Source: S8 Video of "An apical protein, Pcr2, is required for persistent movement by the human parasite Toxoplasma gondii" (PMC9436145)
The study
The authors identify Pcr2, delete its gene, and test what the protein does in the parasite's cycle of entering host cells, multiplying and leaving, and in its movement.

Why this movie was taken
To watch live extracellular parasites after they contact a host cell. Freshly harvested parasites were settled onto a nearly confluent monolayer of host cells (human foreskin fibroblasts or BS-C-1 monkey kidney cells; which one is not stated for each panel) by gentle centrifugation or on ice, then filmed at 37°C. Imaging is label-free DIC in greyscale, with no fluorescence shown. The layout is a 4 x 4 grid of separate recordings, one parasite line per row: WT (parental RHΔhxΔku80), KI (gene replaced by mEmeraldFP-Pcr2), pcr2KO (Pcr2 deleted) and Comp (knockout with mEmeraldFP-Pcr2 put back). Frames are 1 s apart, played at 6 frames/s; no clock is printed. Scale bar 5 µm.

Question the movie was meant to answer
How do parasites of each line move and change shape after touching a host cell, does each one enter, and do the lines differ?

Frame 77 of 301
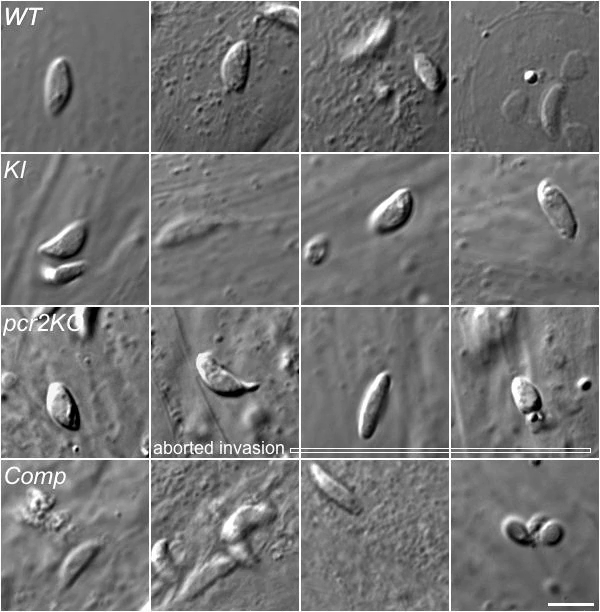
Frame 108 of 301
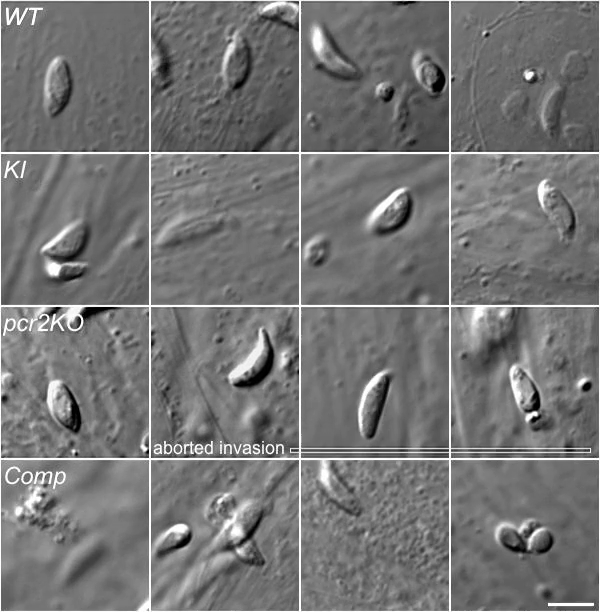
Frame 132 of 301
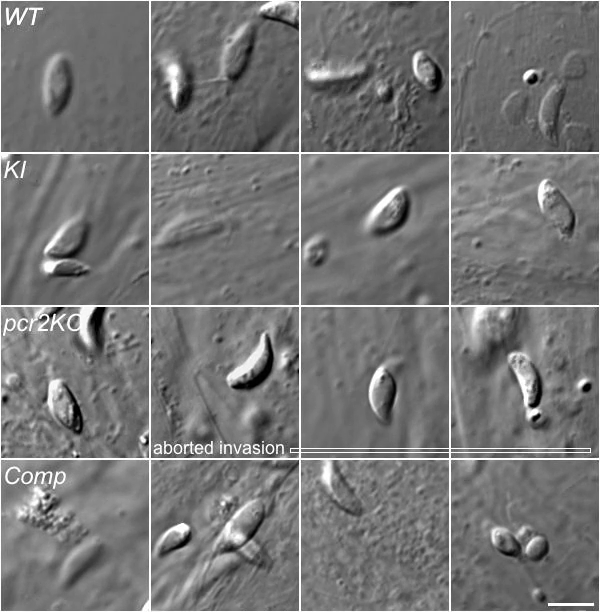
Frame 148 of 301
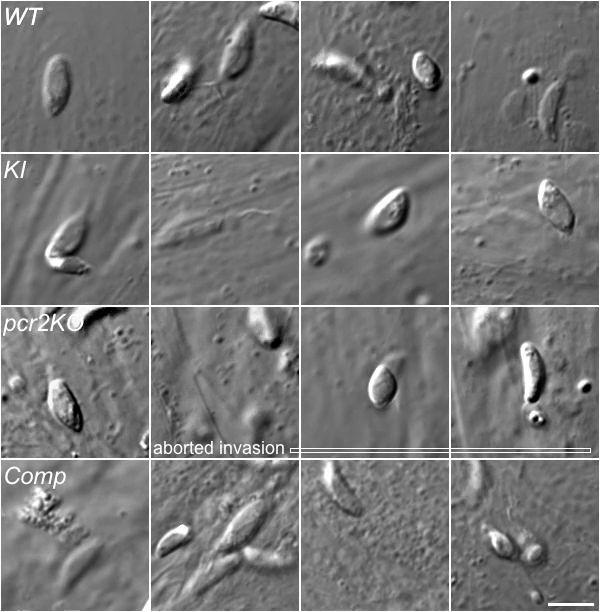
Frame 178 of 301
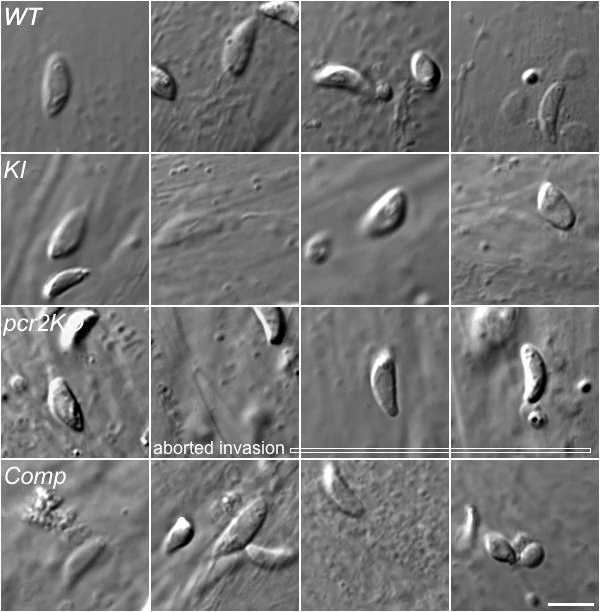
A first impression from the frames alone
Knockout enters in steps, holds about a third of its length inside, then comes back out within seconds. Seen: a faint front segment appears beyond a neck and the outer body shortens. It stalls, advances slightly and stalls again with the outer body almost round at frame 155. By frame 163 it is a full crescent. Inference: pulling comes in bursts, the junction holds nearly 50 s without progress, and withdrawal is faster than a passive slow release would suggest. Stored tension in host membrane or the squeezed body, or reversed force, could drive it out.

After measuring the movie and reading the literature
Knockout parasite partly enters, then backs out
One Toxoplasma parasite lacking Pcr2 pushed nearly a third of its length into (or under) a host cell, faltered, pushed again, and then came completely out in about five seconds, a failed entry that the paper itself already shows.

Toxoplasma enters a host cell by pushing its front through a ring-shaped junction, normally in 20-30 s. The panel in question shows one Pcr2 knockout that starts and fails. Its cause cannot be tested here: there is no z-stack and no junction, actin, nucleus or host-membrane label.

The observation is real in the single parasite traced (1 of 1). A faint front segment appears beyond a neck at frame 109 and measures 2.1 µm by 111-112. It holds to about 120, dips to 1.3 µm at 129, returns to 2.4 µm by 136-140 (about 30% of an 8 µm body), creeps to 2.1 µm by 153 and is gone by 158. A changed-area measure gives the same order of events with a flat control region. Frame repeats and drift do not explain it. The one wild-type parasite traced advances from 0.4 to 4.6 µm in 20 s without reversal.

Some measurements cut against a simple reading. During the dip the neck itself shifted about 0.3 µm and high-threshold exposed length shortened rather than grew, so part of the dip may be tilt or whole-body shift. The nearly round body at 155 is not deeper entry: the front is already shrinking, and similar rounding recurs at 194-232 with no front segment. The exit, 0.31 µm/s, is slower than the first push (0.59) but faster than the second (0.15) and the wild-type entry (about 0.2). Speed therefore neither shows nor excludes stored tension.

The best explanation is aborted entry from intermittent push and poor hold on the host. The paper counts 17 of 27 knockout attempts stalled or aborted, with 263 of 264 wild-type entries completed, and finds that most constricted knockouts lack a proper RON4 ring and shielded front. Whether this parasite had a junction, or had slid under a cell edge, is unknown.

The source paper already shows this very parasite: Fig 9E marks initiation, constriction and 'failed invasion'. The behaviour is known elsewhere. The nearest case is actin and myosin mutants that stall about when the nucleus reaches the junction and are sometimes pushed out. Toxofilin mutants partly enter, rotate and withdraw, and myosin A knockouts enter stop-and-go. In this movie, 2 of 3 knockout panels labelled aborted show a neck followed by release. No other listed movie films knockout invasion.

What is left is a second-by-second trace of one parasite in one focal plane. Interest is low.

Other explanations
1. Whole event is only tipping or defocus. Against: a separate low-contrast segment beyond a near-fixed neck; the authors mark the constriction. For: no z-stack. 0.08. For the rounding at 154-155 alone, tipping 0.8.

2. The 120-129 dip is tilt or whole-body shift. For: neck moves about 0.3 µm; high-threshold exposed length shortens. Against: front area halves (1.9 to 0.9 µm²) and the rear edge moves away. 0.45.

3. Front lies under a host-cell edge or in a fold without a true junction. For: over half of constricted knockouts lack RON4 and are SAG1-accessible over the whole surface (Fig 10D). Untested in this parasite. 0.45; compatible with the best explanation.

4. Stored tension in host membrane or squeezed body expels it. For: exit in 5 s, faster than the second push and the traced WT entry; body shape recovers. Against: slower than the first push; earlier plateaus decline slowly without snapping. Untested. 0.3 as contributor.

5. Active pull-out or reversed motor, with posterior swing. For: exit coincides with the swing. Untested. 0.3 as contributor.

6. Host ruffle or actin tube pushes it out, as for MyoA-deficient parasites. None seen in DIC. 0.1.

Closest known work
PMC9436145 (source, opened): same parasite, same conclusion of fitful, aborted entry; no length trace.

Nearest other: PMC6893294 (opened): act1, mlc1 and myoA mutants stall for up to 8 min, about when the nucleus reaches the junction; some 'terminally stalled before being pushed out from the TJ'. Same stall and expulsion; other genes.

PMC4316648 (opened): about 20% of toxofilin mutants, and an example of a toxofilin-positive parasite, start to enter then rotate and withdraw while RON2 is capped backwards. Same partial entry and retreat; cause given is poor anchoring to the cortex.

PMC3954763 (opened): myoA knockouts enter in 'spasmodic stop-and-go fashion'. Same steps; passages read describe eventual entry.

PMC5101828 (opened): about 40% abortive events for MyoA-deficient parasites with host ruffles/tubes and rearward thrust; such host structures are not seen here.

PMC5242020 (opened): slow invasion; no withdrawal found in the passages read.

PMC7644091 (opened): malaria merozoites ejected after internalisation appeared complete.

Left as new: only the second-by-second trace of one parasite.

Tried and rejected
First segmentation picked up the panel border and was void. Low-threshold outlines merged inserted and exposed parts and failed on some frames. Exposed-body length was rejected as a depth measure because it also changes when the body tips; it went against the slip reading at 121-129. 'Round at 155 means deeper entry' was rejected. 'Withdrawal faster than entry' is rejected against the first push but not against the second push or the traced WT entry. Two searches for reversal of entry brought no closer match.

